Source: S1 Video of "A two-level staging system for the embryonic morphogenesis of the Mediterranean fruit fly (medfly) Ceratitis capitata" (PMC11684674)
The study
The authors use long-term light sheet fluorescence microscopy of living medfly embryos to describe embryonic morphogenesis and build a staging system that can be compared with those of other insects.

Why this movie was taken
It is part of the basic description of normal development, with no experimental treatment. It shows one embryo (dataset DS0001) of a homozygous transgenic line (TREhs43-hid Ala5_F1m2) expressing nuclear-localized EGFP in all cells under the Drosophila polyubiquitin promoter; grey level is EGFP fluorescence. The four panels are the same embryo rotated in 90° steps: 0° (ventrolateral), 90° (dorsolateral), 180° (dorsolateral) and 270° (ventrolateral). Each is a Z maximum projection with image adjustment (ZA). The long axis is vertical; the anterior and posterior ends are not labelled in the frames. The clock at lower left runs from 02:00 h to 62:00 h, 30 min between frames (121 frames). Scale bar 100 µm.

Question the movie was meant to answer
How do the distribution of nuclei and the shape of the embryo change over development, when, and where?

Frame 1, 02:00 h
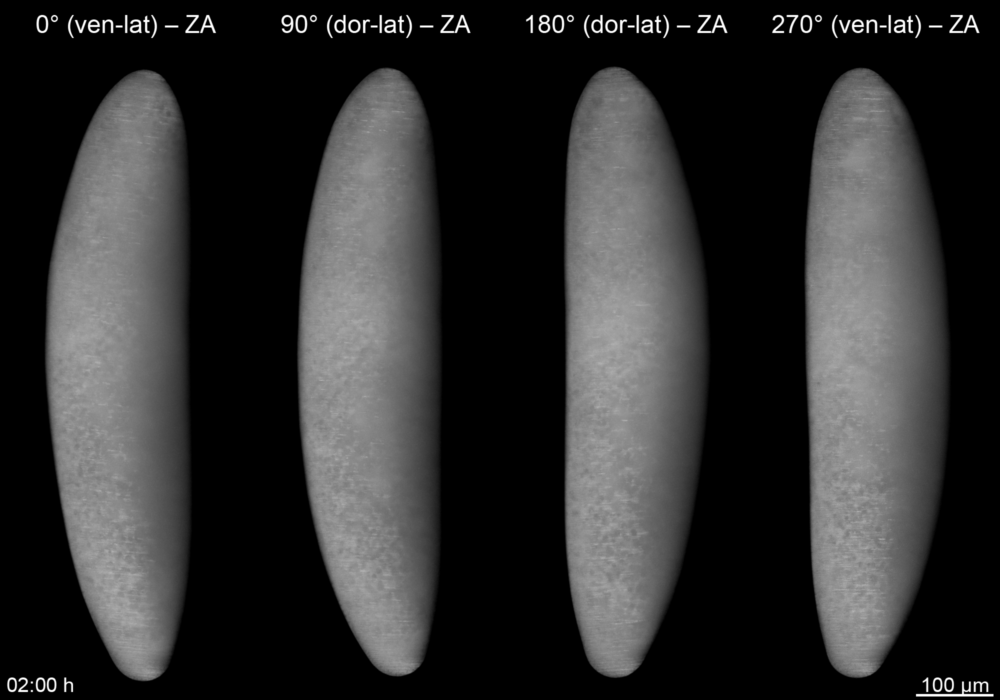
The medfly embryo begins as one large cell, a yolk-rich syncytium inside a stiff eggshell. In *Drosophila* and other flies, its nuclei first divide rapidly and nearly synchronously in the interior without cytokinesis. Most then move outward to the cortex, while some stay behind with the yolk and a few at the posterior pole become the germline. Membranes later grow between the cortical nuclei to make the cellular blastoderm, which gastrulation, germ band extension and retraction, and dorsal closure turn into a larva. EGFP carries a nuclear localization signal, so it should mark each nucleus and disperse when the envelope becomes permeable in mitosis. The four views therefore let us follow where nuclei lie and how tissues reshape over 60 hours.

At 02:00 h the embryo is most likely still in early cleavage, with its nuclei deep inside. The surface has no array of discrete nuclei, no cell outlines, no furrows and no pole cells; it shows only diffuse, finely mottled fluorescence from end to end. That haze is probably maternally supplied EGFP in the cytoplasm plus yolk autofluorescence, with the mottling reflecting yolk and cytoplasm. Yolk scatters light, so internal nuclei would be hidden; their presence and number cannot be judged here. The smooth, gently curved outline shows that morphogenesis has not begun.

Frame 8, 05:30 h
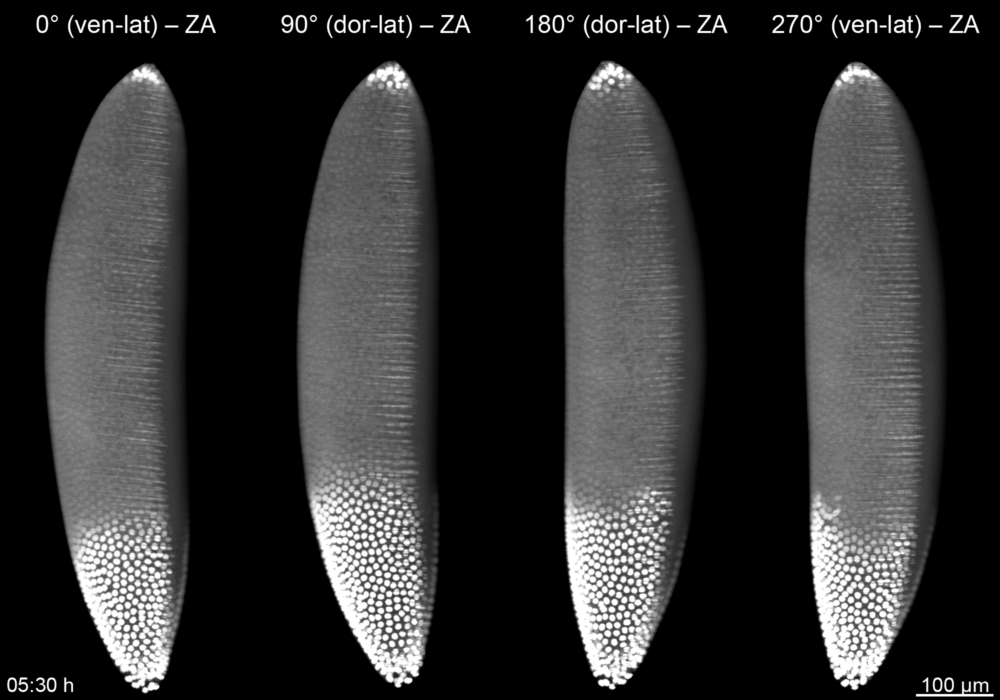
The embryo has become a syncytial blastoderm. Blurred glowing islands, probably energids (nuclei with their cytoplasm), appear beneath the surface at 02:30 h. By 03:30 h discrete, widely spaced nuclei have reached the cortex, most clearly over the posterior and dorsal sides. The yolky contents meanwhile draw back from the shell at both poles by about 20 µm in all, then fill it again by 04:00 h.

The cortical nuclei keep dividing. EGFP is diffuse almost everywhere at 04:00 h, most likely because envelopes are leaky in mitosis; posterior nuclear density then about doubles by 04:30 h and nearly doubles again by 05:00 h (roughly 30, 63 and 114 per 10,000 µm², starting at 03:30 h). At the lower pole, a cluster of round nuclei protrudes beyond the layer, probably pole cells (the germline), making this end posterior.

At 05:30 h EGFP stays nuclear in the posterior region and at the anterior tip but is diffuse between them, so the middle nuclei are probably in mitosis rather than lost. Posterior spacing has not changed since 05:00 h, so those nuclei have probably not yet divided. In *Drosophila*, such waves start at the poles (PMC3616919); here the middle seems to lead, though 30 min sampling cannot show direction.

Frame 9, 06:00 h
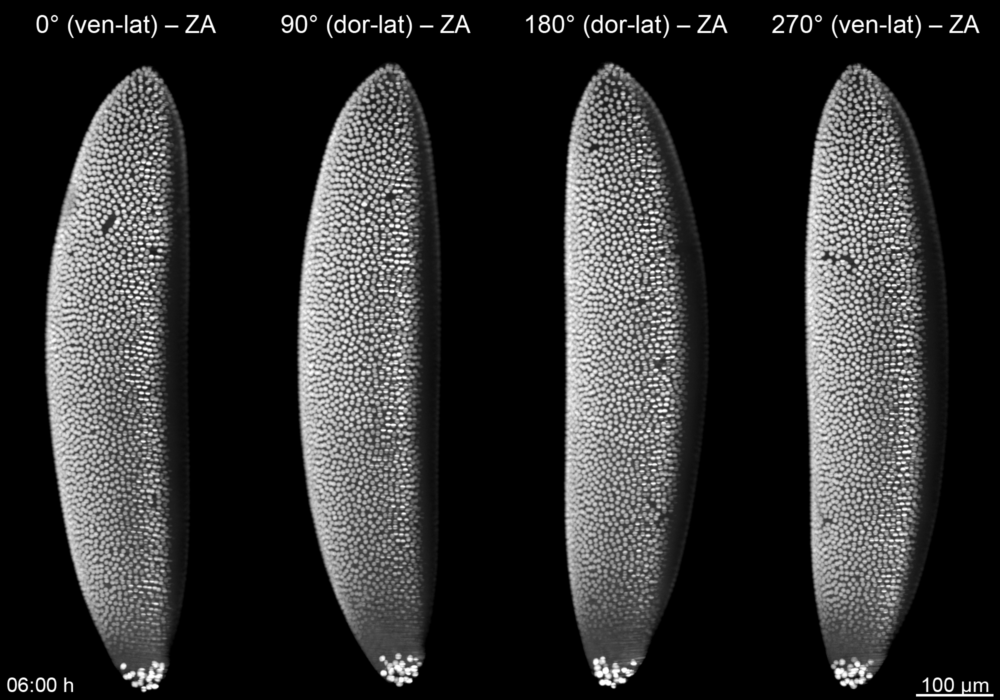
The syncytial blastoderm has completed another nuclear division along most of its length. The middle nuclei have re-formed and re-imported EGFP at almost twice their 05:00 h density (from about 95 to 165 per 10,000 µm²), confirming that they were in mitosis at 05:30 h, not lost. The posterior nuclei, large and widely spaced then, are now smaller and more crowded, so they divided after the middle ones. The few nuclei at the anterior tip have likewise become smaller and more numerous, so both poles lagged and the posterior somatic nuclei are last. Just in front of the pole cells, EGFP is still diffuse, grading into faint nuclei farther forward, as expected if envelopes are resealing in sequence.

The pole cells keep bright nuclei while their somatic neighbours are in mitosis. They are thus out of phase, probably because their own membranes have separated them from the shared cytoplasm that carries the wave.

A few small patches lack nuclei. In *Drosophila*, nuclei that divide abnormally sink into the yolk; that may explain these gaps, though no sinking is resolved here.

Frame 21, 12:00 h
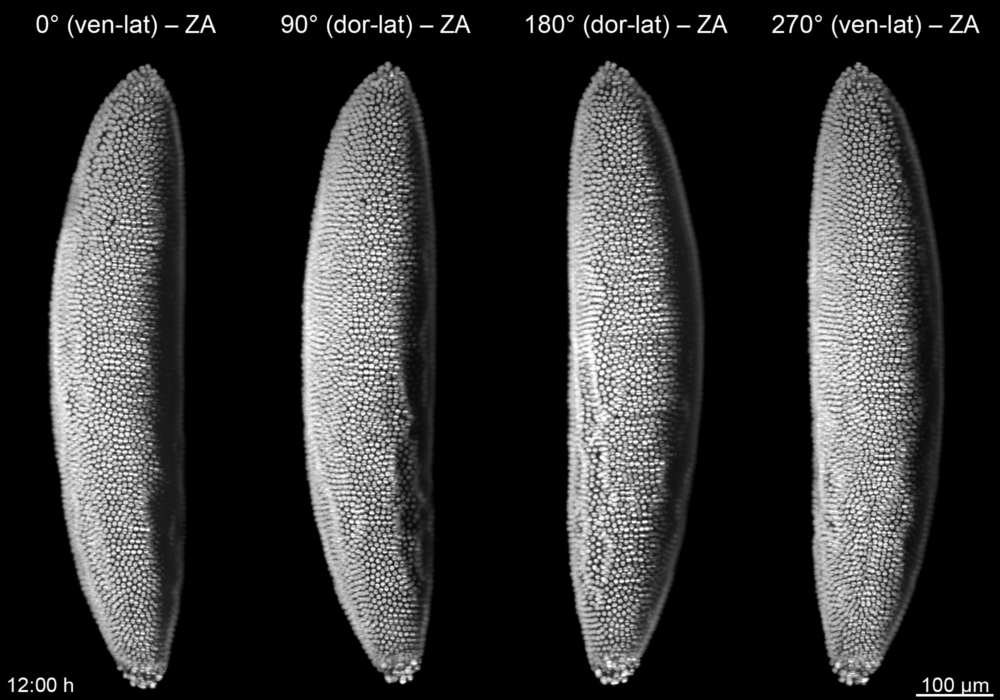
The embryo has gone from dividing nuclei to reshaping tissue. Nearly all the last posterior somatic nuclei had re-formed by 06:30 h, completing the division wave, and nuclear spacing then changed little until about 10:00 h. In *Drosophila*, such a pause is when membranes grow between nuclei to make the cellular blastoderm. That is probably happening here, though EGFP does not label membranes. Most nucleus-free gaps closed by 10:00 h, probably as neighbours spread into them.

By 11:00 h the smooth layer becomes uneven, including near the ventral side, and by 12:00 h its dorsal posterior half has buckled into mostly lengthwise wrinkles, with nuclei there more loosely spaced. Gastrulation has most likely begun. Ventral cells may be internalizing and pulling lateral tissue, while dorsal cells, possibly future amnioserosa, flatten and fold. A ventral furrow is not clearly resolved from these oblique views.

The pole cells form a tighter cap but remain at the posterior tip, so germ band extension has not yet carried them forward along the dorsal side.

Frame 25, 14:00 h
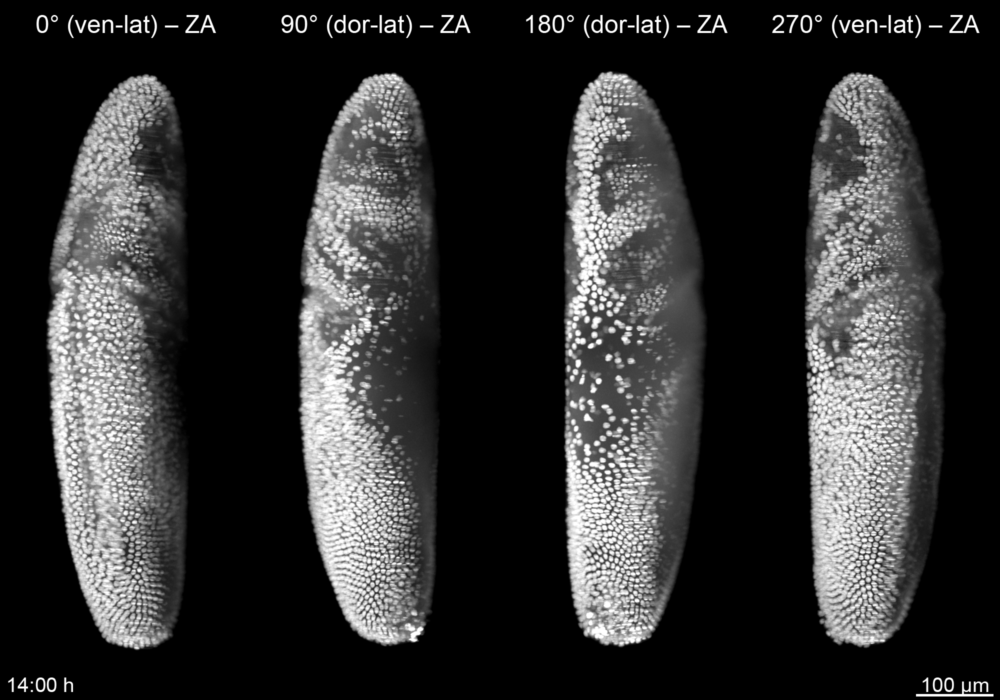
Gastrulation is now unmistakable. From 12:30 to 13:00 h the ventral nuclei become irregular, and by 14:00 h a lengthwise groove or seam marks the ventral side, probably where mesoderm has been internalized. A cleft, most likely the cephalic furrow, begins as a line on the ventral flank at 12:30 h and notches the anterior third from 13:00 h. The dorsal wrinkles had smoothed out by 12:30 h, so they were transient and not the start of this folding. As tissue folds inward, the whole embryo shortens by about 60 µm between 12:00 and 14:00 h and rounds off at both poles.

Behind the furrow, dorsal nuclei spread apart at 13:30 h and are widely scattered by 14:00 h, as expected if future extraembryonic tissue (amnioserosa) is thinning. Pole cells have shifted from the tip onto the dorsal side, so germ band extension is beginning.

Head cells now divide in sharply bounded groups. EGFP disperses in patches at 13:30 h, including a band along the furrow, and by 14:00 h clusters of small nuclei, probably daughters, occupy parts of them while neighbouring patches go diffuse. In *Drosophila*, such mitotic domains reflect patterned *string/cdc25* expression, replacing the earlier waves, and the furrow relieves compression from these divisions and from germ band extension (PMC12527948).

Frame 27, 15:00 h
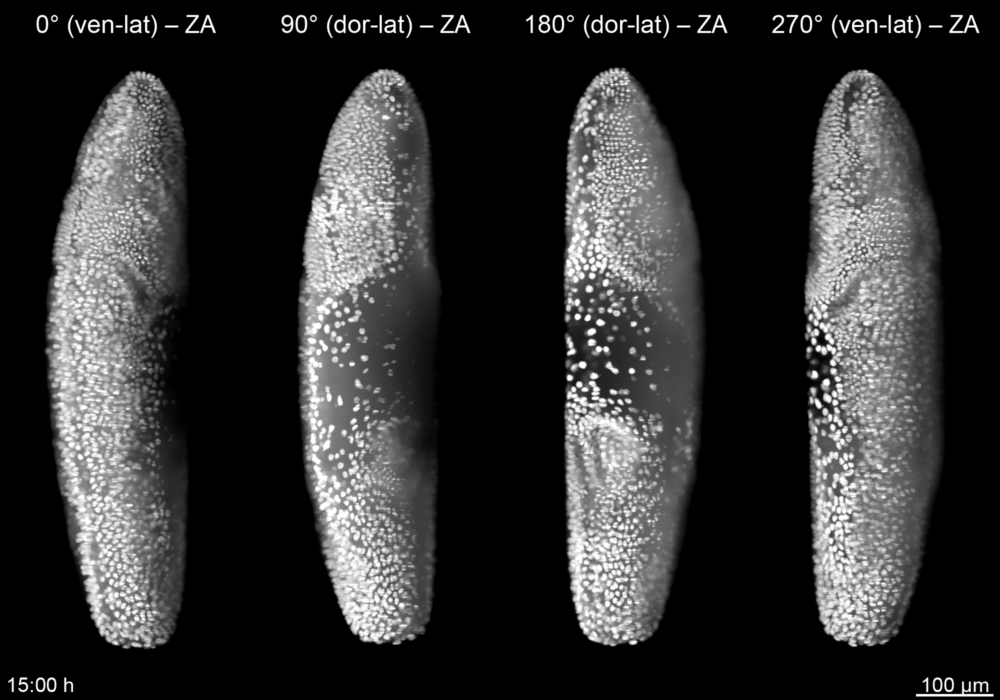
Germ band extension is now in its fast phase. The posterior plate curls into a cup on the dorsal side by 14:30 h, and by 15:00 h its rounded front has advanced roughly another 100 µm toward the head. In *Drosophila*, ventrolateral cells intercalate to narrow and lengthen the trunk while the posterior midgut invaginates. The same processes probably drive this movement, though individual cells cannot be followed at this interval. The pole cells have disappeared from the surface, most likely carried into the cup.

The presumptive amnioserosa gives way to the advancing tissue: its large, sparse nuclei now occupy a shorter dorsal saddle and extend backward along the germ band flanks, consistent with flattening and displacement. The ventral seam fades, as expected if the ectoderm has closed over internalized mesoderm.

Most mitotic patches in the head have refilled with small, crowded nuclei, supporting division rather than loss. Larger nuclei along the dorsal head midline stay sparse, so those cells probably have not divided. The cephalic furrow persists as a shallower lateral cleft.

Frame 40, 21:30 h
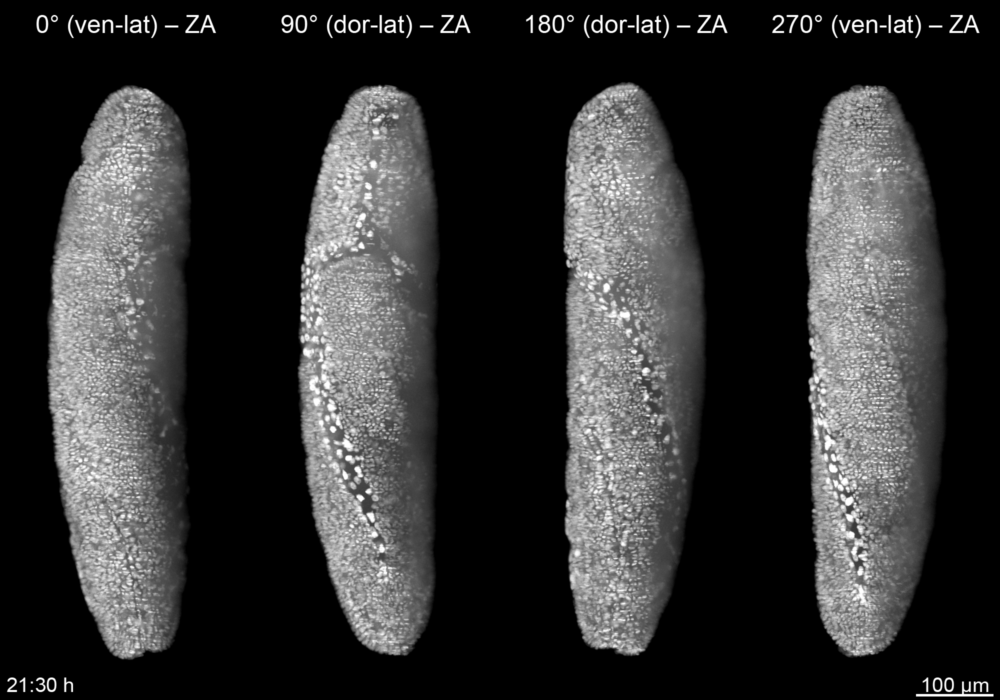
The germ band has finished extending and now sits fully extended, with segmentation probably beginning. Its front reaches the rear of the head by 17:00 h, creeps about 45 µm farther until roughly 19:30 h, then stops, so the posterior trunk is folded back along the dorsal side. The opening of the posterior cup, still visible at the front at 16:30 h, is gone by 17:00 h, probably because it closed.

The presumptive amnioserosa is squeezed into narrow lateral strips, joined in front of the germ band by a thin band and continuous with sparse nuclei along the dorsal head midline. Its nuclei stay large and well separated, as expected of flat cells that have stopped dividing. Ectodermal nuclei become smaller and far more crowded, most likely through further post-blastoderm divisions.

The strips, nearly lengthwise at 17:00 h, run obliquely by 19:30 h, while the dorsal head midline shifts around the circumference. Since the posterior shifts less, the embryo appears twisted within its eggshell, perhaps because an extended body is packed into a fixed space. Shallow scalloping of the trunk may mark early segmental furrows, but germ band retraction has not started.

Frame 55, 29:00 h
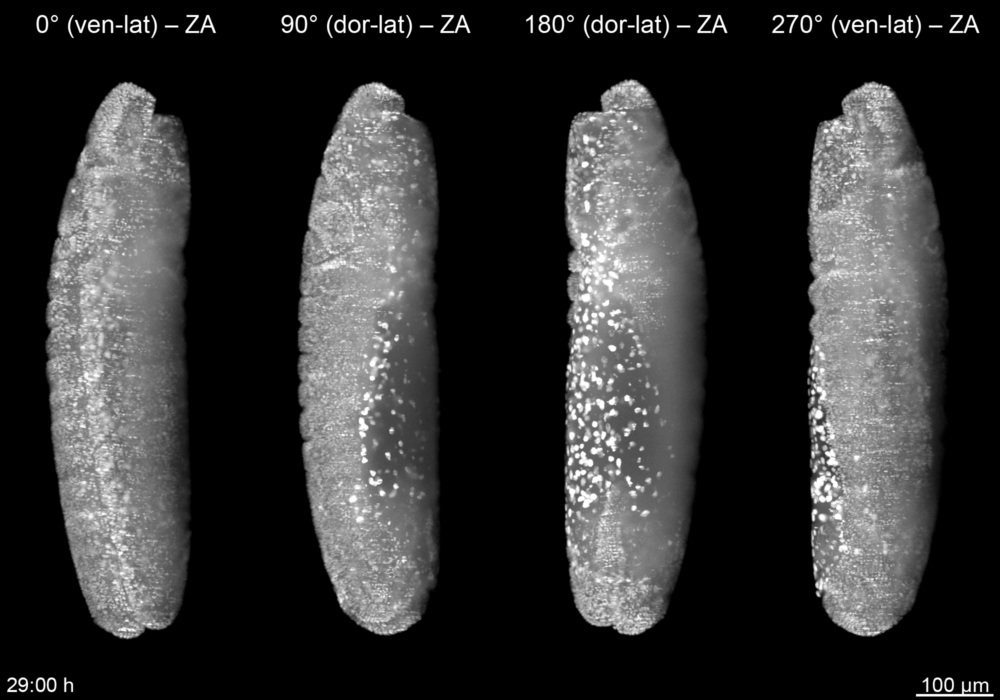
The germ band is retracting, unfolding the trunk so that its tail end travels back toward the posterior pole. Its front barely moves until about 25:00 h, then recedes and seems to speed up after 26:30 h. By 29:00 h it has covered roughly 300 µm, but a narrow tongue of crowded nuclei still lies dorsally, so retraction is incomplete.

The amnioserosa changes from narrow strips into a broad dorsal sheet of large, scattered nuclei, covering the yolk that the germ band leaves exposed. In *Drosophila*, its cells relax from elongated to wide shapes and help pull the germ band back; that is probably so here, though no cell outlines are visible.

Regular furrows now scallop the trunk, confirming segmentation, and lobes and a deep dorsal notch sculpt the head. The ventral midline stands out as a lengthwise band, perhaps the forming nerve cord. The twist eases by 25:00 h, and head and trunk dorsal midlines now roughly align.

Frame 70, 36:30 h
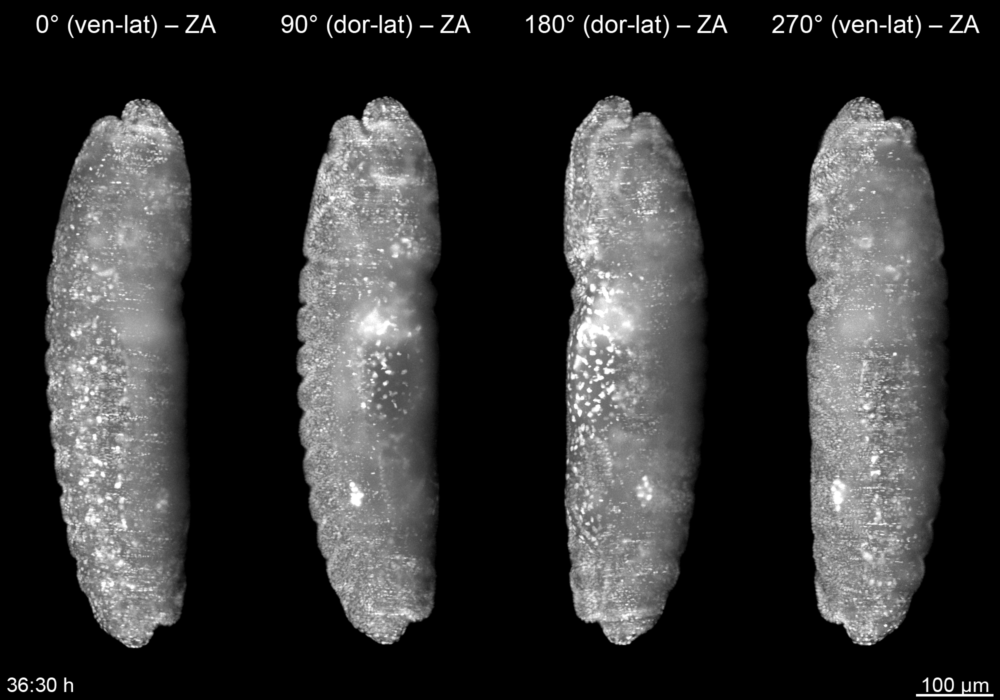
The embryo completes germ band retraction, and two later movements are under way: dorsal closure and head involution. The dorsal tongue of tail tissue is gone by about 32:00 h, leaving the trunk unfolded. The amnioserosa window then narrows and shortens between flanks of small epidermal nuclei. Scattered large nuclei remain farther back, so closure is incomplete. A bright mass grows at its front end, perhaps amnioserosa cells crowding as they contract or sink inward. In *Drosophila*, that contraction works with an actin cable in the epidermal edge.

The front of the head juts out as a lobe, probably the clypeolabrum (future upper lip), already prominent by 31:00 h. Until 33:00 h a notch separates it from the dorsal head; by 35:00 h the notch lies on its ventral side, so the lobe has swung from a dorsal to a ventral orientation, a movement that marks stage 14 in medfly (PMC9200851). It then shortens as ventral lobes, probably gnathal, flank it, and the body as a whole shortens by about 35 µm from 34:30 h. The large dorsal head nuclei become sparse, consistent with tissue folding over them.

From about 32:00 h, a beaded row of bright nuclei on each side of the posterior trunk draws together into a compact cluster by 36:30 h. These are probably the paired gonads, as germ cells from the pole cell cap coalesce with mesoderm.

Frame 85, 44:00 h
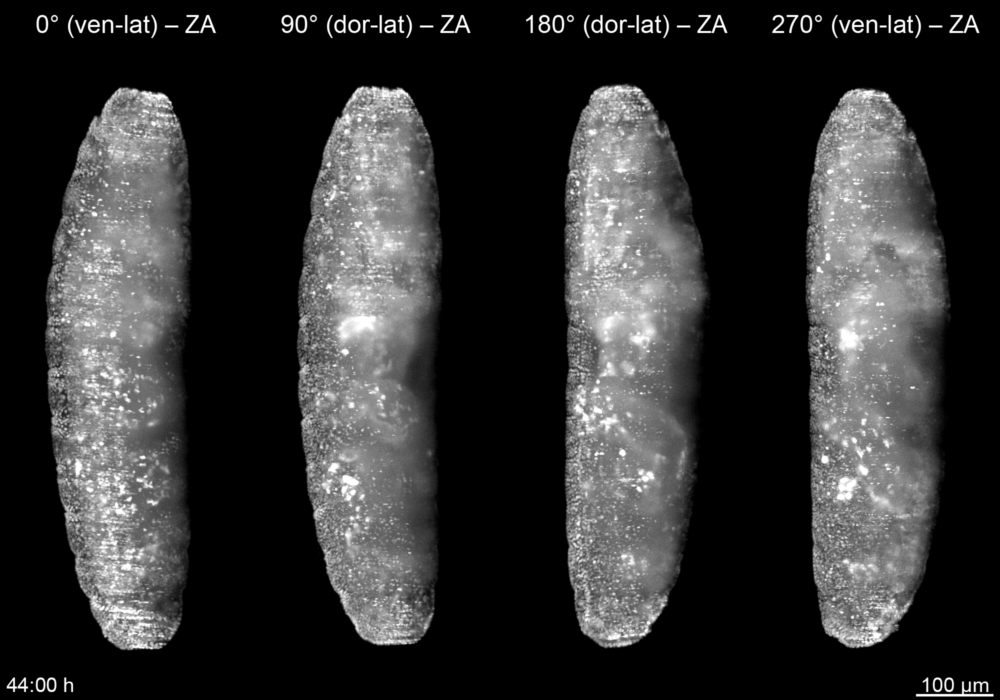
The embryo is finishing dorsal closure and the outward phase of head involution, then begins elongating into a larval shape. The amnioserosa window shrinks to a narrow dorsal line of large nuclei by 39:00–40:00 h. That line breaks up by 42:00 h and is largely gone by 43:00 h, leaving small, regular epidermal nuclei across the back, so the flanks have probably met, although the published stage table puts full epidermal fusion at about 45:00 h (PMC9200851). The bright anterior mass loosens on one flank from 42:30 h, stays compact on the other until about 43:30 h, and dims by 44:00 h, consistent with amnioserosa cells having been internalized, where they die in *Drosophila*.

The snout flattens by 39:00 h as surrounding tissue covers it, and the tail protrusion is gone by 40:00 h. The body shortens by about 50 µm up to 40:00 h, then lengthens past its earlier length by 44:00 h, while the segmental scallops become shallower.

Curved internal boundaries appear in the posterior trunk at 43:00–44:00 h, probably midgut loops. The paired gonad clusters hold their place until about 43:00 h. Internal bright nuclei rearrange markedly by 44:00 h, perhaps from gut movement or the first muscle contractions, though 30 min sampling cannot show twitching.

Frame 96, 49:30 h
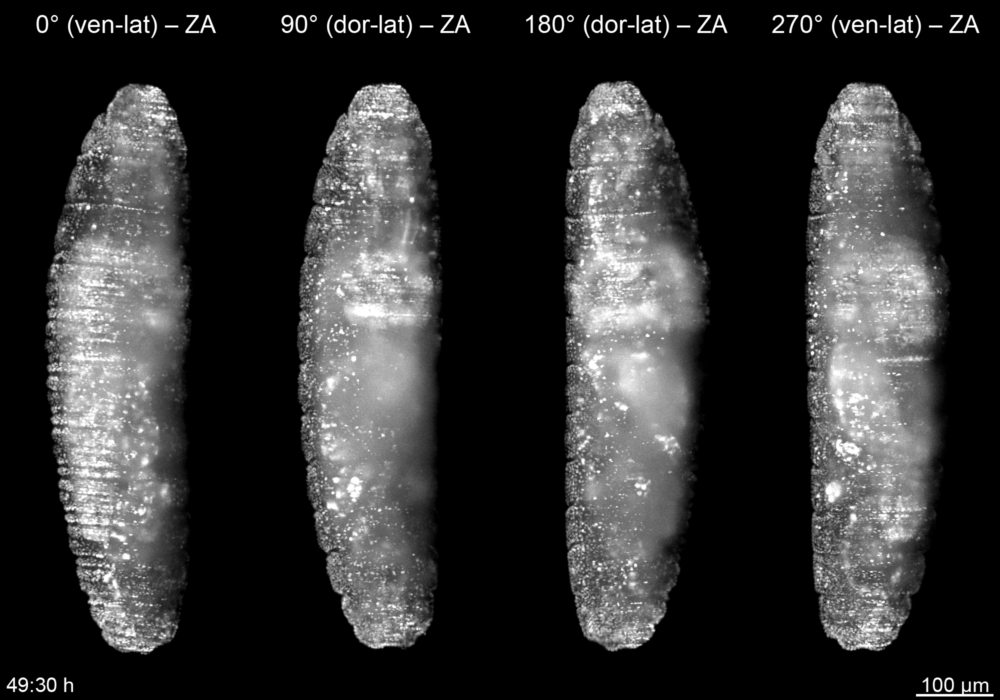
The embryo has moved from building its body plan to maturing its organs. A compact block of small, crowded nuclei with a sharp rear edge comes into view dorsally in the anterior third from about 46:30–47:00 h. It is probably the brain, set back from the head by involution. Ventrally, a dense band begins at the same level and runs backward, most likely the nerve cord; the fine horizontal streaks across it are probably partly optical or caused by movement, not segments. Its rear limit moves forward by roughly 40 µm between 47:30 and 49:30 h while the body keeps its length, so the cord is already condensing.

The curved gut boundaries fade by about 47:00 h. A smooth, rounded glow then forms behind the presumed brain and lengthens obliquely, as expected of yolk-filled midgut being reshaped by its visceral muscle.

The trunk furrows deepen again, perhaps as body-wall muscles pull on the epidermis. The paired presumptive gonads stay compact in the posterior trunk, so the rearrangement at 44:00 h did not disperse them, while other bright nuclei keep shifting.

